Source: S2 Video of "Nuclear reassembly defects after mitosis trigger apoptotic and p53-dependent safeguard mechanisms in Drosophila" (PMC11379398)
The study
The authors study how nuclei are rebuilt after mitosis in Drosophila, using cultured cells and larval wing discs, and what cells and tissues do when this process is disturbed.

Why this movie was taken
It is the Ankle2-depleted member of a pair; S1 Video is the control RNAi. Drosophila D-Mel (d.mel-2) cultured cells were treated with double-stranded RNA to deplete Ankle2, a protein being tested for a role in nuclear reassembly. They express GFP-BAF (green; BAF is a DNA-binding protein that can also interact with lamins and nuclear envelope proteins) and mCherry-Tubulin (magenta; microtubules, including the spindle). Live spinning-disk confocal imaging, one merged panel with several cells in view. The printed clock appears to be h:min:s, running from about -00:51:36 (last digit hard to read) to 01:59:50; time zero is the start of spindle elongation in anaphase. There are 140 frames, which works out at roughly 74 s apart. Scale bar 5 µm.

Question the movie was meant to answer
Where is GFP-BAF before, during and after mitosis in a cell treated with Ankle2 RNAi, and how does its distribution change over time?

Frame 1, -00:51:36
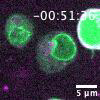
The central cell is still before mitosis with its nucleus closed: GFP-BAF lines the nuclear rim, fills the nucleoplasm more weakly and is faint in the cytoplasm, as expected when BAF bridges chromatin to lamins and envelope proteins. The nucleus sits to one side and is indented where mCherry-Tubulin forms small foci, probably a centrosome or microtubule-organising region; no spindle is visible.

From other work, mitotic kinases of the VRK1/NHK-1 family phosphorylate BAF as cells enter division, loosening its grip on DNA. At mitotic exit, phosphatase activity including PP2A reverses this, and BAF coats the chromosome mass, crosslinking it so that membrane encloses one nucleus and recruiting lamin and LEM-domain proteins. In worms and human cells, Ankle2 (LEM-4) promotes BAF dephosphorylation. The experiment asks whether BAF can leave and return normally when Ankle2 is depleted, with spindle elongation as time zero.

BAF's rim localization here shows that any depletion achieved so far has not abolished its envelope association in this interphase cell. The left neighbour has a more irregular, folded BAF pattern, possibly a misshapen nucleus from an earlier faulty division, though an oblique optical section or poor health could also explain it. The very bright cell is saturated, so its BAF distribution cannot be judged.

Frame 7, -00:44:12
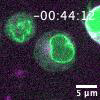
The central cell remains before mitosis, with its nuclear envelope still deforming but not opening. GFP-BAF keeps a continuous rim and stays much stronger in the nucleus than in the cytoplasm, so there is no sign yet of the release expected when mitotic kinases phosphorylate BAF.

The tubulin foci give way to one main focus that stays against the envelope, consistent with a centrosome docked to the nucleus, though it fades in the last frame, perhaps by leaving the optical plane. The dent beside it flattens, while a new infolding deepens on the opposite side over the last few minutes. BAF is brighter there, probably because two stretches of envelope lie close together rather than because more BAF was recruited. No tubulin focus marks this fold, so what drives it is unclear; nuclear rotation could also bring an existing fold into view.

The left neighbour keeps a convoluted BAF pattern as its outline shifts, making a truly folded or lobed nucleus more likely than one oblique section. Its cause remains unknown.

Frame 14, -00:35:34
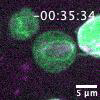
The central cell enters mitosis: its nucleus opens to microtubules, GFP-BAF leaves the nucleus and a spindle forms. Nucleoplasmic BAF fades first, while a thinner rim remains around a shrinking, pinched nucleus. Within about two and a half more minutes, BAF rises throughout the cytoplasm and mCherry-Tubulin fills the former nuclear space, then elongates into a spindle. This fits kinase-driven BAF release and suggests that this step still works under Ankle2 RNAi; the harder test is BAF's return.

Tubulin appears at both opposing indentations just before opening, so the second fold, earlier without an apparent cause, was probably made by the other centrosome's microtubules.

Some BAF persists in layered outlines around the spindle. Fly cells are known to keep membranes there as a spindle envelope, so this is probably residual envelope-associated BAF, although exclusion of cytoplasmic BAF from the spindle could sharpen the outline. The left neighbour's BAF pattern becomes more diffuse, without a visible spindle; a focus change could explain this.

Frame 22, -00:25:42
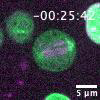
The central cell holds its spindle in prometaphase or metaphase while its leftover envelope material reorganises toward the poles. GFP-BAF's layered outlines along the spindle flanks fade by about -00:30, while BAF builds up as a thick cap at the pole nearest the saturated cell, about twice as bright as the rest of the cell, and later, more weakly, at the opposite pole. This strengthens the idea of a membrane-bound BAF pool over simple exclusion from the spindle, which would not concentrate BAF at the poles. In other fly cells, remnants of the layered nuclear membrane are found at the poles in late prometaphase (PMC6003134). Microtubule motors may gather them, though BAF could instead bind pole-associated proteins.

The paired control cell shows no such caps at this stage. The polar pool may therefore be related to Ankle2 loss, although expression level and optical plane also differ between the two cells.

mCherry-Tubulin thickens into bundles with a lengthwise gap, but the spindle does not lengthen, consistent with waiting for chromosome attachment. BAF shows no band across the spindle middle, suggesting that it stays off the unlabelled chromosomes. BAF has thus been released from the nucleoplasm and has spread through the cytoplasm, but part of it stays on envelope-like material.

The left neighbour's folded BAF pattern reduces to a short bright bar in diffuse signal, perhaps a collapsing fold or a different optical section; no spindle is visible.

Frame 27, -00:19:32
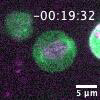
The central cell remains in prometaphase or metaphase: its spindle becomes more compact without elongating, while the BAF pool at the poles loosens. The lengthwise gap between the mCherry-Tubulin bundles narrows by about -00:23 and is hard to see by the end, probably as microtubules organise around aligning chromosomes, though spindle rotation or a focus shift could also hide it. The cell is presumably waiting for the spindle checkpoint to be satisfied. Whether this wait is unusually long needs the control.

GFP-BAF's thick cap near the saturated cell spreads into a broader, dimmer crescent, and the two poles become more alike. Envelope membranes may be dispersing around the poles, or BAF may still be detaching into the cytoplasm. BAF stays low in the spindle and forms no chromosome-like band, so its mitotic exclusion holds under Ankle2 RNAi.

The left neighbour's BAF bar briefly appears as separate patches, then turns mostly diffuse. With no visible spindle, drift out of focus is as plausible as BAF release.

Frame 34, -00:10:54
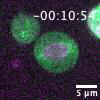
The central cell is still holding before anaphase, about 30 minutes after its nucleus opened to microtubules. Its mCherry-Tubulin spindle stays short and compact at about 7 µm, with no lengthening, as expected if the checkpoint or unfinished chromosome alignment is delaying sister separation. The chromosomes are unlabelled, so these cannot be told apart. The paired control cell takes roughly 35 to 38 minutes from nuclear opening to anaphase, so the wait so far is not abnormal.

GFP-BAF also keeps its present distribution: low in the spindle, spread through the cytoplasm, and modestly enriched around both poles. The polar crescents persist rather than continuing to disperse, favouring a stable membrane-associated BAF pool. This pool is not seen in the control cell, whose mitotic BAF is nearly even outside the spindle. In fly embryos, BAF stays longer on the membranes around the spindle after anaphase when Ankle2 cannot bind PP2A (PMC11835388), so incomplete dephosphorylation might favour this location. No BAF reloads onto a chromosome-like mass, but that is expected before mitotic exit and does not yet test Ankle2.

The left neighbour regains bright BAF patches and folds from about -00:17 without a visible spindle. Its earlier diffuse look was therefore more likely movement through the optical section than mitotic BAF release.

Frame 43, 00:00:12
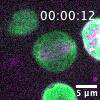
The central cell begins anaphase. Its mCherry-Tubulin spindle stays about 7 to 7.5 µm long until -00:01:02. By 00:00:12 it has lengthened to about 9.5 µm, with tubulin strongest toward the two separated poles and thinner, but still present, between them. The abrupt change after a wait of about 41 minutes since the nucleus opened fits checkpoint release: APC/C activation would free the sister chromatids and lower Cdk1 activity, while motors push the poles apart and kinetochore fibres shorten. That wait is close to the control cell's, so Ankle2 depletion does not clearly delay anaphase here. The cell stays round, so cytokinesis has not visibly begun.

GFP-BAF remains mostly cytoplasmic, with its polar enrichment now pressed into narrower zones between the advancing poles and the cortex. The space between the poles looks less distinct from the cytoplasm, perhaps because microtubules thin there and BAF mixes in, but no chromosome-shaped band forms. This is too early to call a failure, since BAF normally reloads later in mitotic exit; the Ankle2 test starts now.

The left neighbour's BAF patches fade into diffuse signal again without a spindle, still consistent with movement out of focus.

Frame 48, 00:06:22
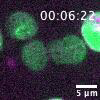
The central cell passes through anaphase and divides in two, while GFP-BAF does not visibly return to the segregated chromosomes. The poles move apart and the cell elongates by 00:02:40. A shallow waist appears by 00:03:54, and a furrow has separated the daughters, at least in this plane, by 00:05:08. This speed, close to the control's, suggests that Cdk1 inactivation and RhoA-driven actomyosin contraction work under Ankle2 RNAi. mCherry-Tubulin is too weak to show a clear midbody.

GFP-BAF's polar crescents fade as the cell stretches, and both daughters are left with mostly diffuse signal: no core, cap or rim marks a forming nucleus. The paired control cell differs sharply: BAF outlines both chromosome masses by about four minutes and fills two compact, very bright nuclei by five to six minutes, leaving the cytoplasm depleted. The missing return is therefore a failure or strong delay of BAF reloading. Ankle2 depletion is known to leave BAF hyperphosphorylated in these cells (PMC11835388), which is the likely cause, though this movie does not report phosphorylation. Chromatin lying out of plane could hide a weak signal. The daughter beside the saturated cell has a brighter patch at its outer side, too vague to call a nucleus.

The left neighbour's BAF patches reappear, again consistent with movement through focus.

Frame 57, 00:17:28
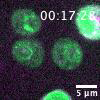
Both daughters begin to gather GFP-BAF onto envelope-like structures, but late and without building a clear nucleus. From about 00:10, weak patches and short streaks appear toward their outer sides, where the segregated chromosomes and polar membranes should lie. In the daughter beneath the left neighbour, an mCherry-Tubulin focus, probably the inherited centrosome, becomes clear at the outer side by about 00:14. A thin BAF arc cups it on the side facing the sister and by 00:17 forms an uneven loop around it. Its sister has only a vague, patchy loop. This softens the earlier reading of blocked reloading: BAF return looks delayed, weak and disorganised, not absent.

No compact BAF-coated mass appears first, and the enclosed space is no richer in BAF than the cytoplasm. Tubulin within the loop suggests membranes wrapped around the centrosome region, an unsealed nucleus or one dented by the centrosome; overlap in depth could also explain it. BAF that stays phosphorylated would probably bind membrane partners better than DNA: in the test tube, doubly phosphorylated human BAF loses DNA affinity about 5000-fold but still binds emerin and lamin A/C (PMC8053085). Chromatin is unlabelled, so this is not tested here.

The daughters round up and separate, so division proceeds despite this. The left neighbour's BAF condenses into bright clumps, reinforcing its abnormal nuclear shape.

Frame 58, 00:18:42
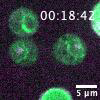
Both daughters now organise microtubules around one focus each, and GFP-BAF still marks only incomplete envelope-like fragments beside it. The mCherry-Tubulin foci sit toward the outer sides, where the spindle poles ended up, so they are probably the inherited centrosomes rebuilding interphase arrays. In the daughter nearer the saturated cell, the vague loop becomes a short, clearer BAF arc facing its sister, with the tubulin focus on the arc's other side. In the sister, the thin arc breaks into patches, also on the inner side of the focus.

A focus close to BAF is not abnormal in itself: the mother's centrosome region was docked against her nuclear rim, and the control daughters also have a tubulin focus against theirs. What is abnormal is that the BAF forms no closed rim and encloses no BAF-rich interior, both of which the control daughters have at this age or earlier. The fragments could be the centrosome-facing side of a misshapen nucleus or membranes gathered around the centrosome. All the cells shifted in this interval, so a change of plane may explain both the sharper foci and the fragmented arc.

The left neighbour's clumps now look like one thick crescent bordering a BAF-poor space, so they were probably parts of an uneven rim.

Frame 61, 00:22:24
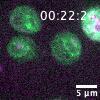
Some 20 minutes after anaphase onset, both daughters still fail to build a recognisable nucleus, and their GFP-BAF stays on weak, shifting material around the microtubule-organising region. In the daughter beneath the left neighbour, BAF forms a broad, uneven ring around the persistent mCherry-Tubulin focus. In its sister, a bright patch on the inner side of the loop fades as another appears further along it, while the tubulin focus becomes diffuse.

A sealed nucleus would exclude tubulin, so a ring centred on the focus strengthens the idea that BAF sits on membranes gathered around the centrosome rather than on chromatin. BAF probably remains too phosphorylated to bind DNA well, though this movie cannot show that. The moving patches could be membrane rearranging or cells rotating through the optical section.

The left neighbour's crescent first outlines a BAF-poor space, supporting an uneven rim, then shrinks to a bright clump, probably through a change of plane.

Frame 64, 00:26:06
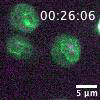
Both daughters continue to gather GFP-BAF around their microtubule-organising regions, but neither has built a compact nucleus 26 minutes after anaphase onset. In the daughter nearest the departing saturated cell, the mCherry-Tubulin focus sharpens again by 00:23:38 and persists, so its earlier fading was probably movement out of focus rather than loss of the array. BAF becomes a broad, grainy zone around that focus and fills much of the outer half of the cell, leaving the side facing its sister poorer in BAF.

This zone resembles a cluster of membranes around the centrosome more than one sealed envelope, which should exclude the microtubules. A misshapen nucleus lying above or below the focus could look similar. In the sister, the BAF ring breaks into curved streaks as the tubulin focus fades, so layered membranes or a changing plane could explain it. BAF's membrane association thus seems to recover, while chromatin binding remains unproven without a DNA marker.

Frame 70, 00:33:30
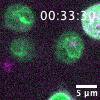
The daughter nearest the saturated cell now holds a steadier GFP-BAF compartment, but 33 minutes after anaphase onset it still does not look like a normal nucleus. The grainy zone gains a clearer edge on the side facing its sister. That edge blurs around 00:30, then returns by 00:32 as an irregular outline, broad around the mCherry-Tubulin focus and narrowing into a brighter-edged lobe. Because the shape recurs, it is probably a real structure rather than chance fragments in one optical section.

The tubulin focus lies within this outline throughout, which still argues against a single sealed nucleus in this plane. Membranes wrapped around the centrosome region fit best, though a lobed nucleus folded around the focus could look the same, so the outline does not prove BAF has rebound chromatin.

The sister loses its curved streaks and keeps only a weak patch on its outer side, through either dispersal or a focus change. The left neighbour's bright bar again borders a BAF-poor space, consistent with its uneven rim.

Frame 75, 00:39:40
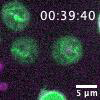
Nearly 40 minutes after anaphase onset, both daughters still keep GFP-BAF on loose material around an interior that is not enriched in BAF, and neither has rebuilt the smooth rim and BAF-filled nucleoplasm the mother cell had. In the daughter nearest the saturated cell, the mCherry-Tubulin focus persists throughout while the lobed outline gives way to a rounder, grainy zone around it. By 00:39:40 that zone blends into the rest of the cytoplasm, with a small bright patch beside the focus. So the compartment is less stable than it looked, as expected of unsealed membranes around the centrosome, although cell rotation could also hide its edge.

The sister regains a thick, uneven BAF ring or arc around a BAF-poor centre from 00:34 to 00:38, then shows a curved band on its outer side. Its earlier weak patch was therefore probably a focus change, not dispersal. The recurring ring could be an envelope poorly loaded with BAF or more gathered membrane; without a chromatin marker these cannot be separated.

The left neighbour's bright bar persists, consistent with a stable fold or thick rim segment.

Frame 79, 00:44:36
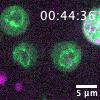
Both daughters now show GFP-BAF as more complete loops, yet about 45 minutes after anaphase onset the interior of each remains BAF-poor. In the daughter with the persistent mCherry-Tubulin focus, separate BAF patches around the focus give way by 00:43 to a thick, grainy ring, clearest at 00:44:36, with the focus still inside it. Its outline had therefore probably been lost at 00:39:40 through rotation or focus, not through disassembly. In the sister, a dim, uneven ring sharpens into a thin, tapered loop.

Envelope-associated BAF thus seems to be recovering, but the mother's BAF-filled nucleoplasm is not. Tubulin inside the ring still favours membranes encircling the centrosome region over a sealed nucleus, although a nucleus folded around the focus remains possible.

The left neighbour's bright bar now proves to be the thickest part of a ring around a BAF-poor centre. Its likeness to the daughters makes an earlier faulty division more plausible, though that division was not seen.

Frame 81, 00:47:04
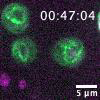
Both daughters keep GFP-BAF on a collar around a BAF-poor, tubulin-containing centre, with no sign of a BAF-filled nucleus 47 minutes after anaphase onset. In the daughter with the persistent mCherry-Tubulin focus, the collar survives all through this interval but changes shape: the ring becomes oblong as the focus dims at 00:45:50, then shows a bright, angular inner edge toward its sister while tubulin returns as a broader patch filling much of the enclosed space. A collar that stays centred on microtubules while deforming fits loose membranes held around the centrosome region better than a sealed envelope stiffened by lamina, though cell rotation could also reshape it.

The sister's loop loses definition on the side facing its twin and keeps a stronger outer edge, with faint tubulin in the centre. Uneven BAF loading or a tilted section could explain this. BAF has therefore recovered some membrane association, but its chromatin binding remains untested here.

The left neighbour's lopsided ring is unchanged, so its thick segment is a lasting feature.

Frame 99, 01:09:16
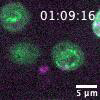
The daughter nearest the saturated cell now separates its GFP-BAF compartment from its microtubules. mCherry-Tubulin still lies inside the collar until about 00:58, sits toward one side at 01:01:52, and by 01:09:16 forms a patch at the collar's outer edge. The collar itself becomes an oval of beaded BAF patches, with strands crossing a BAF-poor interior.

This weakens my earlier preference for membranes encircling the centrosome: a misshapen, folded nucleus that had cupped the focus now fits about as well, although cell rotation could also produce the change. Even so, more than an hour after anaphase onset the daughter lacks the mother's smooth rim and BAF-filled nucleoplasm, so recovery remains incomplete.

The sister's loop breaks into streaks and turns diffuse by about 00:58 as the whole cell blurs, so focus loss is likelier than BAF release. In the left neighbour, tubulin appears just outside the thick BAF bar from 00:54 to 01:01, so that segment probably faces its centrosome region.

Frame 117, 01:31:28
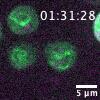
The daughter nearest the saturated cell keeps GFP-BAF on a persistent but misshapen envelope, and 90 minutes after anaphase onset it has still not restored the mother's smooth, BAF-filled nucleus. From about 01:12 its collar carries a notch that recurs in most views through 01:27, giving a heart-like outline around a BAF-poor interior. By 01:31:28 this plane shows two separate patches and a lower arc. mCherry-Tubulin is weak and mostly at the collar's outer edge, no longer in its centre. A folded or lobed nucleus therefore now fits better than membranes encircling the centrosome, though sealing and chromatin binding remain untested.

The sister's diffuse BAF regathers into a small, grainy ring-like zone by 01:31, supporting earlier focus loss rather than BAF release.

In the left neighbour, the thick BAF bar ends as a V with its point toward the tubulin patch just outside it. That strengthens the idea that BAF is densest on the centrosome-facing rim, perhaps where envelope is folded.

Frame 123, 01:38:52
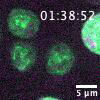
Both daughters still carry GFP-BAF on misshapen envelopes almost 100 minutes after anaphase onset, and neither regains a smooth rim or a BAF-filled nucleoplasm. In the sister beneath the left neighbour, the small grainy zone opens by 01:36 into an elongated, uneven loop with streaks crossing it. It stays visible to the end, so BAF had remained on a sizeable envelope while that cell looked diffuse. In the other daughter, two patches join into a crooked band facing a separate lower arc across a BAF-poor gap. This fits the notched outline seen in a new plane, though a fragmented envelope would look similar.

In the left neighbour, the BAF V narrows to a short bar, then a clump, always beside the tubulin patch. This supports a fold at the centrosome-facing rim, viewed at changing angles.

BAF's envelope association thus persists without the nuclei rounding up, probably because early chromatin crosslinking failed; chromatin binding remains untested.

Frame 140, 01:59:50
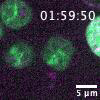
Two hours after anaphase onset, both daughters have kept GFP-BAF on misshapen envelopes, and neither has rebuilt the mother's smooth rim and BAF-filled nucleoplasm. In the sister beneath the left neighbour, the elongated loop gives way from about 01:48 to a bent, patchy band. Its hollow faces the outer side of the cell, but the main mCherry-Tubulin patch lies beside the band's lower part, mostly toward the other daughter; tubulin in the hollow is faint and appears only near the end. Microtubules may help to bend this nucleus, but they do not clearly explain the hollow. The mother's nucleus was dented too, but kept a continuous rim, so the dent alone is not the defect.

In the other daughter, band and arc give way to a more compact zone, ending as a bright patch joined to a small loop around a BAF-poor space. The envelope may have compacted, or rotated.

The left neighbour's bar again edges a BAF-poor space on the tubulin-facing side, supporting a lasting fold there.

Overall, BAF leaves at mitotic entry, but returns late, unevenly and mainly to envelope-like structures. In the paired control cell, BAF coats both chromosome masses within about five minutes and a smooth, BAF-filled nucleus is present an hour later, so the difference fits Ankle2 loss. Impaired BAF dephosphorylation is the likely cause, since BAF becomes hyperphosphorylated in these cells after Ankle2 RNAi (PMC11835388), but one cell per condition cannot prove it.

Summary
BAF normally ties chromatin to lamins and envelope proteins, leaves when mitotic kinases phosphorylate it, and returns after dephosphorylation. At -00:51:36 the mother cell has a continuous GFP-BAF rim and a BAF-filled nucleoplasm. Between about -00:43 and -00:39 nucleoplasmic BAF falls, the nucleus opens to microtubules and BAF spreads into the cytoplasm; a spindle has formed by -00:35. Until anaphase BAF stays low in the spindle, with a pool around the poles. The spindle elongates by 00:00:12, about 41 minutes after opening and close to the control's timing, and a furrow separates the daughters by about 00:05, so cell division proceeds. BAF, however, forms no visible coat on a chromosome-like mass, whereas in the control both masses are brightly coated by about five minutes. Weak patches appear from about 00:10, and uneven loops become clearer by about 00:44. These loops keep changing shape, through real remodelling, rotation or focus, and at 01:59:50 both daughters still lack the mother's smooth rim and BAF-rich nucleoplasm. Probably, persistent BAF phosphorylation prevents early chromatin crosslinking, leaving a misshapen envelope; Ankle2 RNAi does leave BAF hyperphosphorylated in these cells (PMC11835388).

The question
The movie answers the question clearly for before and during mitosis, and partly for afterwards. BAF is at the rim and in the nucleoplasm beforehand (-00:51:36), then mainly cytoplasmic with polar enrichment during mitosis (-00:10:54). Afterwards it is diffuse at first, then returns late and unevenly to envelope-like structures (00:22:24, 00:44:36), without restoring the original pattern by 01:59:50. In the control, a closed BAF rim is clear by about nine minutes, and the nucleus is smooth and BAF-filled about an hour after anaphase. In the companion Ankle2 RNAi movie with labelled chromatin, the daughters' chromosomes stay in irregular clumps with only patchy lamin for well over an hour, consistent with failed reassembly. Chromatin is unlabelled here and only one plane is visible, so chromatin binding, envelope sealing and the exact moment of return remain uncertain. Only one division per condition is followed, and depletion is not shown in the movie.

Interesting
First, BAF gathers around the spindle poles (about -00:30 to 00:00), reaching about twice the typical cell level, whereas the control cell shows no polar caps. It may ride on envelope membranes through LEM-domain partners; when Ankle2 cannot bind PP2A, BAF also stays longer on spindle membranes in fly embryos after anaphase (PMC11835388). I am confident of the enrichment, less that Ankle2 loss causes it; imaging more cells per condition with an ER marker and a LEM protein such as Otefin, and comparing unphosphorylatable BAF, would test this.

Second, tubulin lies within the BAF collar of one daughter until about 00:58, then at its edge by 01:09:16. Membranes may first surround the centrosome, or a soft nucleus may fold around it. I am unsure which; z-stacks with histone and centrosome markers, plus a nuclear import reporter for sealing, would separate them.

Third, the left neighbour, not seen dividing, repeatedly shows its brightest BAF beside a tubulin patch (for example 01:59:50). Microtubule forces may fold its envelope there. I am moderately confident of the association; brief microtubule depolymerisation, with lamin imaging, would show whether the fold relaxes.

